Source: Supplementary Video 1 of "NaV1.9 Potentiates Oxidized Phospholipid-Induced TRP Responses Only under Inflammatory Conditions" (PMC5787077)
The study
The authors culture sensory neurons from the dorsal root ganglia (DRG) of adult mice and ask how oxidized phospholipids, irritant lipids formed in inflamed tissue, excite them, and whether the sodium channel NaV1.9 plays a part.

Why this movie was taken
It belongs to the basic description of responses to PGPC, a single purified oxidized phospholipid. Neurons (wild type according to the matching figure), cultured for about 1 day, are loaded with the calcium dye Oregon Green 488 BAPTA-1 AM (brighter when calcium rises) and shown in pseudocolour; the colours appear to run from blue (low) through green to red (high), but no colour key is given. Under continuous perfusion they receive, in turn, PGPC (10 µM), AITC (mustard oil compound, TRPA1 agonist, 10 µM), capsaicin (TRPV1 agonist, 1 µM) and KCl (50 mM, to identify neurons). Application times are not stated. Single panel, widefield, 20x objective, acquired at 5 Hz; printed clock 0 to 399 s. No scale bar. The label A marks one cell singled out by the authors.

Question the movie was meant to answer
Does calcium in individual neurons change during each stimulus, and with what time course?

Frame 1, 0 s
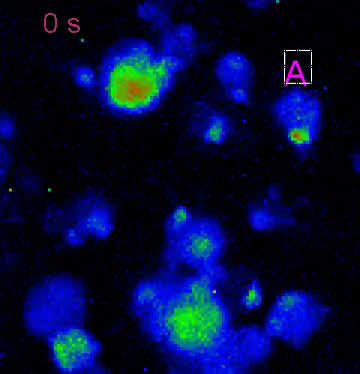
These are sensory neurons taken out of the dorsal root ganglia of adult mice. After about a day in culture they are rounded cell bodies of mixed size, and the much smaller bodies pressed against some of them are probably satellite glia or cell fragments. At rest, pumps, exchangers and internal stores hold cytosolic calcium near 100 nM, as known from other work. In nociceptors, opening TRPA1 or TRPV1 lets calcium in directly and also depolarizes the membrane, recruiting sodium channels, spikes and voltage-gated calcium channels. The experiment asks whether PGPC can trigger such a rise, then uses AITC and capsaicin to show which cells carry functional TRPA1 and TRPV1, and KCl to identify excitable neurons.

The field now looks like a starting baseline, presumably before PGPC. Most somata, including cell A, have a low dye signal, leaving room for a rise. Two large cell bodies or clusters, and a small spot at the edge of cell A, are already brighter. Because this dye is read at one wavelength, that may reflect heavy loading, thickness or damage rather than high calcium, so each cell is best compared with itself over time. A single frame cannot show whether any cell is spontaneously active.

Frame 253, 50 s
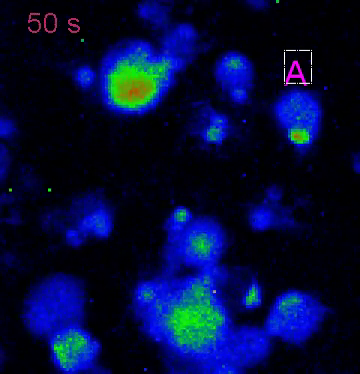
Three neurons start firing brief calcium transients within seconds of PGPC delivery, so the lipid is probably exciting them. No soma shows a transient in the first 35 s, which makes that period a true baseline. The PGPC caption appears at about 35 s and goes at about 45 s. Cell A brightens across its whole soma at about 38 s and again at 44, 46 and 49 s. The soma nearest cell A and the one beside the large lower cluster both begin at 45 to 46 s, and each fires a second time by 50 s. Calcium rises in under a second and then falls over seconds, as expected when a few spikes open voltage-gated calcium channels and pumps and buffers clear the load.

The shared onset about 10 s after the caption fits the lipid reaching the cells then. Cell A's first transient comes after only 2 to 3 s, so it may reflect the switch of solution or chance firing. The other somata stay flat, which argues for a selective action and against general membrane leak. In a cell line, PGPC can open TRPA1 and, in some cells, TRPV1 [PMC5511297]; nothing here shows which channel acts.

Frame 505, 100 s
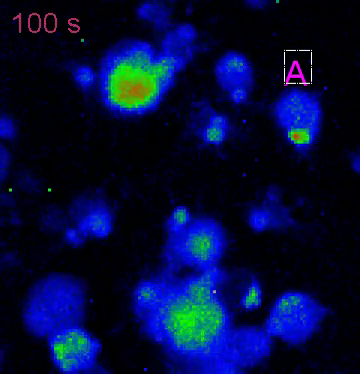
PGPC-driven firing reaches its height in the first seconds of this interval and then dies away. Cell A fires at about 53, 54 and 56 s, so closely that its calcium does not return to rest in between, and once more at about 65 s. The soma beside the large lower cluster fires at 53 and 57 s and then stops. The soma nearest cell A fires more sparsely, at about 62 and 90 s. Separate transients rather than a plateau suggest that PGPC mainly brings these neurons to spike threshold, instead of opening so many calcium-permeable channels that pumps are overwhelmed.

The firing could end because the lipid is washing away, its target channel desensitizes or sodium channels inactivate in depolarized cells; the delivery period is not marked, so these cannot be separated. The three responders settle slightly above their level before PGPC, most clearly the soma nearest cell A, so a weak influx or slow release from stores probably remains. The other somata stay flat, which again argues against PGPC acting like a detergent.

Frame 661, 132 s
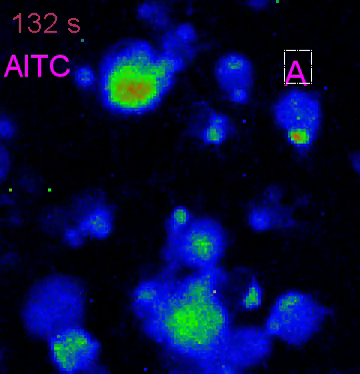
The neurons reach the AITC step quiet again. No soma fires a transient from 100 to 132 s, and cell A has been silent since about 65 s, so the PGPC-driven firing has ended. The three PGPC responders still rest slightly above their level before the lipid, while non-responders do not, so some effect of PGPC or of the earlier firing probably persists. Cells that stayed silent may lack the channels PGPC acts on, or the lipid may have opened too few to reach spike threshold; KCl must still show which of them are excitable.

The AITC caption has only just appeared, so the lack of a rise says nothing yet about TRPA1. AITC crosses the membrane and, as known from other work, covalently modifies cysteines on the channel's cytosolic side, so activation builds over seconds or longer. A rise in only some cells would fit TRPA1's restriction to a subset of nociceptors. If PGPC has already opened and desensitized TRPA1, the AITC response could be reduced.

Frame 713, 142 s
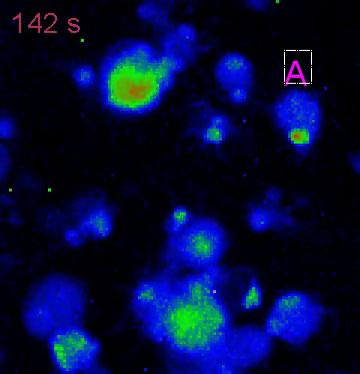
Cell A fires again after nearly 70 s of silence, while the other neurons stay at rest. Its calcium jumps in under a second at about 135 s, is falling by 137 s and is near rest by 139 to 140 s. The rise fills the soma and has no counterpart in neighbouring cells, so a short burst of spikes opening voltage-gated calcium channels fits, with buffering, pumps and mitochondria then removing the load. The other two PGPC responders do not join in.

The renewed firing follows the AITC caption by only about 3 s. During PGPC the shared onset took about 10 s, so AITC may not yet have reached the cells at an effective dose. Cell A's first PGPC transient also came within 3 s of its caption, however, so this cell may see the new solution early, or react to the change of flow. AITC on TRPA1, excitability left by PGPC and chance firing all remain possible. A single transient is not the sustained rise expected if much TRPA1 were open.

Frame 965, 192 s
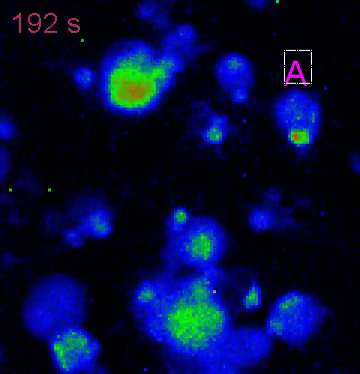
Cell A now fires repeatedly, with calcium transients at about 143, 158, 176 and 185 s and another close behind the last. Each rises in under a second, and the isolated ones return near rest in about 4 to 5 s. They are somewhat larger and more widely spaced than those during PGPC, so each probably reflects a compact burst of spikes. Repeated spiking without a plateau fits a weak depolarizing drive that brings the membrane to threshold from time to time. A little TRPA1 current could supply that drive; lingering PGPC or intrinsic firing could do the same. The bright spot at its edge hardly follows the soma, so it is probably a separate body.

No other soma fires, including the two that responded to PGPC. A faint, lasting rise develops after about 138 s along the outer margin of the large lower cluster, and smaller ones in the round soma above it and the soma beside it. These changes start after the AITC caption but are too small to assign confidently to TRPA1.

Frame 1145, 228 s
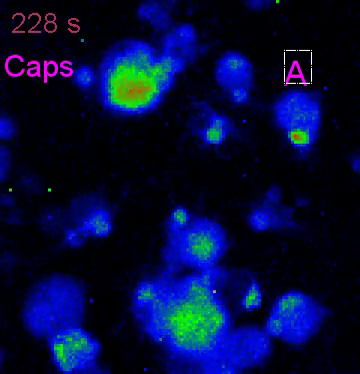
Cell A goes on firing at a low rate up to the capsaicin step, with transients at about 202 and 220 s. Its intervals have lengthened to nearly 20 s, so the drive is probably fading through washout or channel desensitization, or the cell is simply irregular. No other soma fires a clear transient; the soma beside the large lower cluster shows at most one very small rise at 220 s. No cell has a large sustained response in the 95 s since the AITC caption, so strong TRPA1 activity is unlikely.

In other work on mouse DRG neurons, cells excited by the parent lipid mixture usually also respond to AITC [PMC5511297]. The two other PGPC responders do not follow that pattern clearly: PGPC may have desensitized their TRPA1, or may have excited them by another route.

The capsaicin caption has only just appeared, so the quiet at this moment says nothing about TRPV1. In other work capsaicin at 1 µM excites sensitive DRG neurons within seconds and keeps calcium high for minutes [PMC10671062].

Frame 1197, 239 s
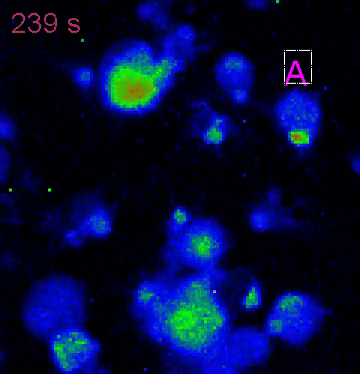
The neurons hold resting calcium in the first 11 s or so of the capsaicin step. No soma rises, and cell A, which last fired at about 220 s, gives no further transient. Because capsaicin opens TRPV1 soon after reaching a cell in other work, the quiet means either that the drug has not arrived at an effective dose or that these cells carry little functional TRPV1. The second reading is premature. The caption has gone by 239 s, after about 10 s like the earlier ones, so it probably flags the start of a step rather than its full duration.

Two of the PGPC responders began about 10 s after their caption, so drug arrival would be expected about now if the delay were the same. Capsaicin is lipophilic and could be held back by the tubing or need time to build up in the membrane.

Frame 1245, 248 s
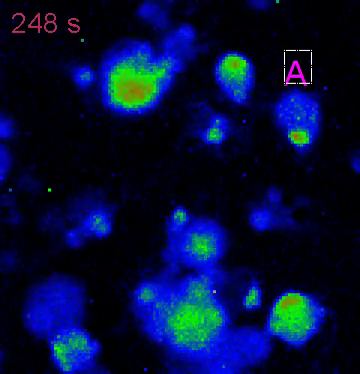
Capsaicin has probably now reached the cells, and two neurons respond with a steep calcium rise: the soma nearest cell A and the one beside the large lower cluster. Both are near rest at 244 s. The first starts at about 245 s and the second at about 246 s, and both are still climbing at 248 s. This fits TRPV1 opening and admitting calcium directly, with depolarization recruiting voltage-gated calcium channels. Each soma is brightest where it was already brighter at rest, so this need not mark the entry site.

These are the same two neurons that fired with cell A during PGPC, so PGPC sensitivity and probable TRPV1 function coincide in them. The response differs in kind: PGPC gave separate small transients, whereas capsaicin gives one continuous, much larger rise. Cell A stays at rest, so its own PGPC firing probably did not need TRPV1.

The lag of about 17 s after the caption is longer than the 10 s seen with PGPC, which may reflect slower delivery or build-up of capsaicin.

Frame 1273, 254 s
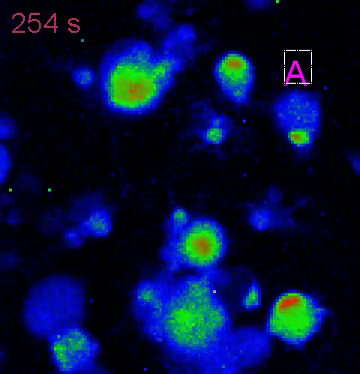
Two more cells join the capsaicin response: one cut by the border of the field, from about 249 s, and the round soma above the large lower cluster, from about 250 s. The border cell levels off by 251 s, while the round soma is still climbing at 254 s. The two earlier responders gain little after 252 s. A sustained rise, unlike the PGPC transients, fits TRPV1 staying open until influx comes to match extrusion and mitochondrial uptake, although the high-affinity dye could be near saturation. Neither new responder fired during PGPC, so probable TRPV1 function alone did not make a neuron respond to this dose of the lipid.

The later onset may come from less TRPV1, more time to reach threshold or uneven drug arrival. A thin curved process leading toward the round soma also starts to brighten from about 250 s, probably a neurite in which calcium enters locally or through spikes. Cell A and the remaining somata stay at rest, so little functional TRPV1 in cell A becomes more likely.

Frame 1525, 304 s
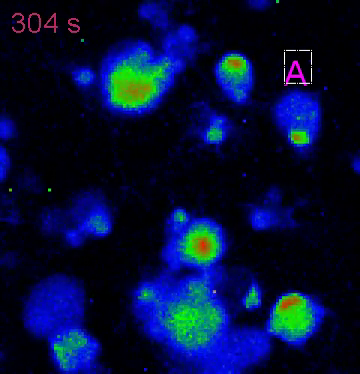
The capsaicin responders stay far above rest, but they have begun to reduce their calcium. Signal peaks at about 255 to 260 s; by 304 s the two earliest responders and the round soma have lost about an eighth of their rise, and the border cell about a third. Bleaching is far too small to explain this. In other work TRPV1 desensitization is at least partly calcium-dependent [PMC10267357], so influx is probably waning, while remaining current, capsaicin still in the membrane or mitochondria returning calcium keep the level high. A dye near saturation would understate the fall.

A dim, blurred body between the upper cluster and the large dim soma rises slowly from about 256 s, peaks near 280 s and is falling by 304 s. It may be an out-of-focus neuron with little TRPV1, neurites or glia responding to transmitter from active neurons. The thin curved process also stays visible. Cell A and the other main somata stay at rest more than 70 s after the caption, so cell A probably has little functional TRPV1. KCl must still show which silent cells are excitable.

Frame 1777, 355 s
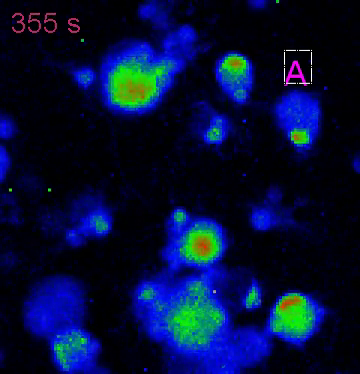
The capsaicin responders still hold high calcium about 110 s after the first one rose, and their recovery has slowed almost to a stop. From 304 to 355 s the soma nearest cell A and the one beside the large lower cluster lose only about a further 5% of their rise, while the round soma and the border cell stay level. TRPV1 should be at least partly desensitized by now, so a plateau this long suggests that some channels still conduct or that mitochondria are returning stored calcium; impaired extrusion in overloaded cells is also possible. In other work 1 µM capsaicin keeps calcium raised for several minutes in sensitive DRG neurons [PMC10671062], so the plateau alone does not mean damage. A nearly saturated dye would hide part of any decline.

The dim, blurred body that responded slowly falls most of the way back. Cell A and the silent main somata stay at rest, and cell A fires no transient. No KCl caption has appeared, so the excitability of the silent cells is still untested. KCl may add little signal in the responders if their dye is already near saturation.

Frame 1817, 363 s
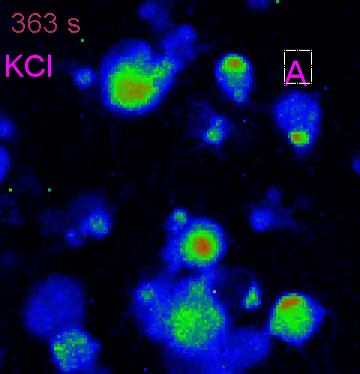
The neurons enter the KCl step with calcium unchanged: the caption appears at 356 s, and up to 363 s cell A and the other silent somata stay within flicker. Raising external potassium to 50 mM should shift the potassium equilibrium potential to roughly -30 mV, depolarizing any intact neuron and opening its voltage-gated calcium channels without needing TRPA1 or TRPV1. That entry normally follows within a second or so in other work, so the high-potassium solution has probably not arrived yet. PGPC responses shared an onset about 10 s after their caption and capsaicin responses began after about 17 s, so potassium would be expected between about 366 and 373 s. The present silence therefore does not mark these cells as inexcitable or non-neuronal.

The capsaicin responders still sit near their plateau, a little below their peak, nearly two minutes after the first rise.

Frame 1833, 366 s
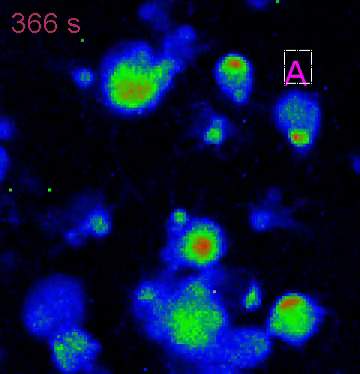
The high-potassium solution reaches the field, and silent neurons begin to take up calcium about 9 s after the caption. Cell A jumps in under a second at about 364 s and then loses nearly half of that rise by 366 s, like its earlier transients. It probably fires a burst of spikes as it passes threshold, before steady depolarization takes over. The soma nearest cell A, already high from capsaicin, also starts to gain at 364 to 365 s. The soma at the edge of the large lower cluster rises from about 365 s and the large dim soma from about 366 s. Onsets shared by cells of different size and pharmacology fit potassium depolarizing the membrane and opening voltage-gated calcium channels; cell A's jump alone could have been another of its own bursts.

This lag matches the roughly 10 s seen with PGPC and is shorter than capsaicin's 17 s, so part of capsaicin's delay was probably drug build-up or slow recruitment of TRPV1. The other capsaicin responders show little added rise.

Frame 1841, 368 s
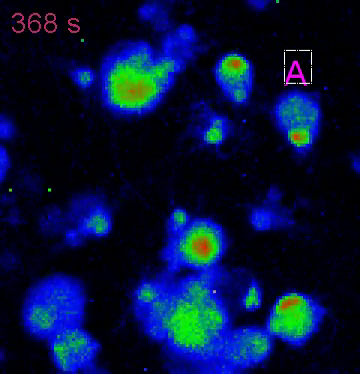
The high-potassium solution is now depolarizing many of the cells, and calcium is entering them, probably through voltage-gated channels. The soma at the edge of the large lower cluster and the large dim soma climb steeply from 366 to 368 s. Both were silent during capsaicin, so they probably have little functional TRPV1 rather than being inexcitable. In other work, large DRG neurons often lack TRPV1. The large dim soma is brightest on one side, which may be thicker cytoplasm or an overlapping cell, not the entry site.

Cell A stops falling after its first spike-like jump and begins a second rise by 368 s. That pattern differs from its earlier transients, which simply decayed, and fits maintained depolarization by potassium. The soma nearest cell A adds a small rise on top of its capsaicin plateau, so its dye is not fully saturated and its calcium channels still work. The small body between that soma and the upper cluster brightens too; it may be a small neuron, neurites or glia. The other capsaicin responders gain almost nothing.

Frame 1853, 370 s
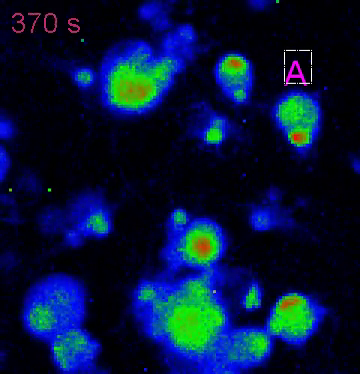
The high-potassium solution now drives calcium steadily into cell A, whose whole soma climbs from 368 to 370 s to about 90% of its eventual rise above rest. This second rise is smooth and far larger than its transients, so maintained entry through voltage-gated channels is much more likely than another spontaneous burst. Cell A is therefore an excitable neuron whose silence during capsaicin was not due to failed calcium channels or dye. The climb probably follows external potassium building up as the bath is exchanged, with influx outrunning extrusion.

The large lower cluster also brightens, including the lobe toward the round capsaicin responder. Its strong resting signal was thus not simply dead or saturated dye; it probably contains at least one excitable neuron, although stray light from rising neighbours may add a little. The edge soma and the large dim soma gain more slowly. Several small bodies across the field and the side lobe of the upper cluster begin to brighten, while the main body of the upper cluster does not. Small bodies are not necessarily neurons: in other work depolarized sensory neurons release glutamate, and satellite glia answer glutamate with calcium rises [PMC3699553].

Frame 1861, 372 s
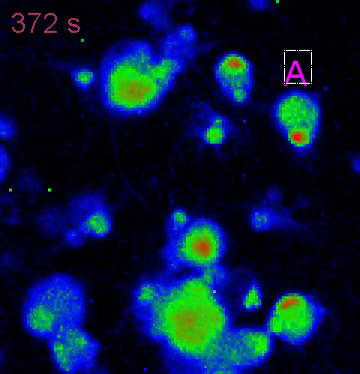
The large lower cluster now has the fastest-growing potassium response, as calcium keeps entering at least one neuron there. Its main body and the lobe toward the round capsaicin responder brighten step by step from 370 to 372 s. The gain is too large and too well confined to the cluster to be mainly stray light, which strengthens the case for an excitable neuron there. Because this cluster stayed flat during capsaicin, that neuron probably has little functional TRPV1. Its rise lags cell A's by 2 to 3 s, perhaps because solution reaches the interior of a cluster slowly.

Cell A gains a little by 371 s and then roughly holds, so extrusion and mitochondrial uptake may be catching up with influx, or its calcium channels may be starting to inactivate. The large dim soma still creeps upward.

The thin curved process first seen during capsaicin brightens slightly again, and a small patch beneath the round responder brightens strongly. These may be neurites taking up calcium through their own voltage-gated channels. The small bodies and the upper cluster's side lobe keep rising; the upper cluster's main body and the capsaicin responders change little.

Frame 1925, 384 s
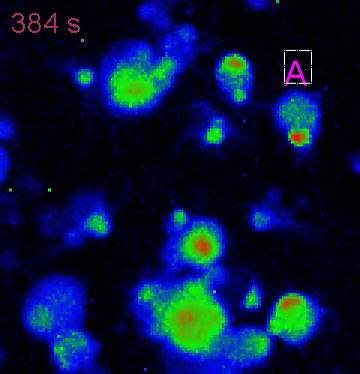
The potassium response peaks at about 375 to 376 s, and several cells then remove calcium faster than it enters. Cell A begins to fade by 378 to 379 s and has lost more than 40% of its rise by 384 s. The large dim soma loses about a quarter, but the soma at the edge of the cluster only about an eighth. The small bodies and the patch beneath the round responder peak at 375 to 382 s, and most are falling by 384 s. A decline shared by such different cells fits potassium washing out, so that membranes repolarize and calcium channels close. Channel inactivation could contribute, since the washout time is unknown.

The large lower cluster falls only partly; a heavier load, a smaller surface relative to volume or a nearly saturated dye could slow its apparent recovery. The soma nearest cell A and the one beside the cluster hold a small potassium-driven gain on their capsaicin plateau, so they remain excitable.

The main body of the upper cluster does something different: after about 376 s it dims below its level before potassium. It may be losing dye through damage or swelling, or shifting in focus; a true fall in calcium is less certain.

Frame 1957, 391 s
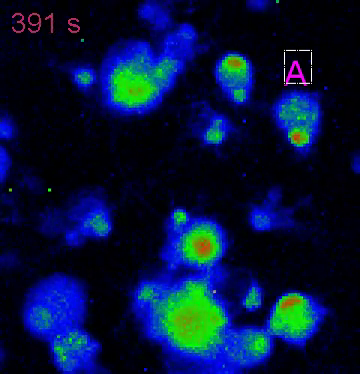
The cells are in the slow tail of recovery from the potassium challenge, and they clear calcium at very different rates. The small bodies and the patch beneath the round capsaicin responder fall quickly toward rest. The large dim soma fades a little further. Cell A changes little after its fast fall, and the soma at the edge of the cluster keeps most of its rise. The large lower cluster is still clearing its load: its core loses signal only a little at a time from 384 to 391 s. A slow tail like this often reflects mitochondria handing back calcium they took up during the peak while pumps export it, although dye leaving saturation could also shape the curve. No soma fires a new transient.

The soma nearest cell A and the one beside the cluster lose part of their small potassium-driven gain but stay near their capsaicin plateau about 145 s after onset. They can thus still clear some added calcium, which argues against complete failure of extrusion; a separate cause dating from capsaicin probably maintains the rest. The main body of the upper cluster stays below its level before potassium, with its cause unresolved.

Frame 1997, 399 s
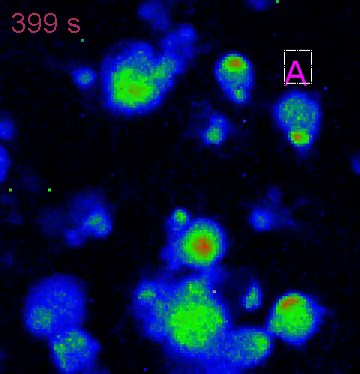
The large lower cluster now clears its potassium-driven load faster: it lost only about a tenth of its remaining rise from 384 to 391 s but loses more than half from 391 to 399 s. A slow shoulder followed by a faster fall fits mitochondria finishing their release of stored calcium, or dye leaving saturation. The small bodies are mostly back near rest. Cell A still keeps about 45% of its rise, the large dim soma about 60% and the edge soma about 80%. The soma nearest cell A and the one beside the cluster return to their level before potassium, still far above rest about 150 s after capsaicin; the round responder stays high, so full reversibility remains untested.

Across the movie, PGPC makes cell A and two neighbours fire brief calcium transients that stop within about a minute. Cell A alone fires again after AITC. Capsaicin then gives the two neighbours a large sustained rise, and also two cells that PGPC left silent. Potassium confirms that cell A is excitable although capsaicin did not excite it. The 35 s of quiet before PGPC supports the lipid as the cause of the first firing, but without a vehicle control a few chance transients, especially cell A's later ones, cannot be excluded.

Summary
DRG neurons keep resting calcium low until channel opening or firing lets it in faster than pumps and mitochondria remove it. In the first 35 s no soma fired. After the PGPC caption (about 35 s), cell A and two neighbours, the soma nearest it and the one beside the lower cluster, fired brief transients: cell A from 38 to 66 s, the others from 45–46 s to 57 and 90 s. They resemble short spike bursts feeding voltage-gated calcium channels. After the AITC caption (132 s) only cell A fired, about eight isolated transients from 135 to 220 s. After the capsaicin caption (about 229 s), the two neighbours, the round soma and a cell at the field border rose steeply from 245–250 s, fitting TRPV1 opening, then declined by roughly an eighth to a third by 304 s and stayed high. After the KCl caption (356 s), cell A, the edge soma, the large dim soma, the lower cluster and several small bodies rose from about 364 s, peaked mostly near 375–380 s and recovered at different rates. Capsaicin-silent KCl responders were therefore excitable but probably had little functional TRPV1.

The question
Yes. Each stimulus was followed by calcium changes in individual neurons, each with its own time course. PGPC: repeated transients, each rising in under a second and clearing in seconds, in three neurons, over within about a minute; two began together about 10 s after the caption. AITC: isolated transients in cell A only, the first just 3 s after the caption, plus faint lasting rises elsewhere that are too small to assign. Capsaicin: one large rise over about 5 s and a long plateau in four cells, with a slow, small rise in a dim body that peaked near 280 s. KCl: a rise within seconds, in cell A a spike-like jump before a sustained climb, then partial recovery by 399 s. The quiet opening supports PGPC as the cause of the first firing, and in the paper's other movie neurons pretreated with inflammatory soup fire similar transients during PGPC while one large cell stays silent. Neither movie has a vehicle control, delivery periods are not marked, and a pseudocolour, single-wavelength dye gives no absolute calcium.

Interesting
1. PGPC sensitivity and capsaicin sensitivity only partly overlap: two neurons responded to both, cell A to PGPC but not capsaicin, and the round soma and border cell to capsaicin but not PGPC. I am confident in the pattern for these few cells. TRPV1 was probably neither needed nor sufficient; PGPC can open TRPA1 in other work [PMC5511297], yet only cell A fired after AITC. TRPA1 and TRPV1 blockers, a reversed drug order and more cells would test this.

2. Cell A was silent for nearly 70 s and then fired 3 s after the AITC caption, with larger, more widely spaced transients than during PGPC. AITC, the solution switch, lingering PGPC or intrinsic firing could be the cause; my confidence in any one is low. Vehicle switches, a TRPA1 blocker and simultaneous patch recording would separate these.

3. The capsaicin responders stayed high for about 150 s, but two of them gained and lost a small extra rise around KCl, so neither extrusion nor the dye had failed completely. Persistent TRPV1 influx or mitochondrial release is my guess for the plateau. A TRPV1 antagonist or removal of external calcium during the plateau, with a low-affinity dye and a viability stain, would test it.

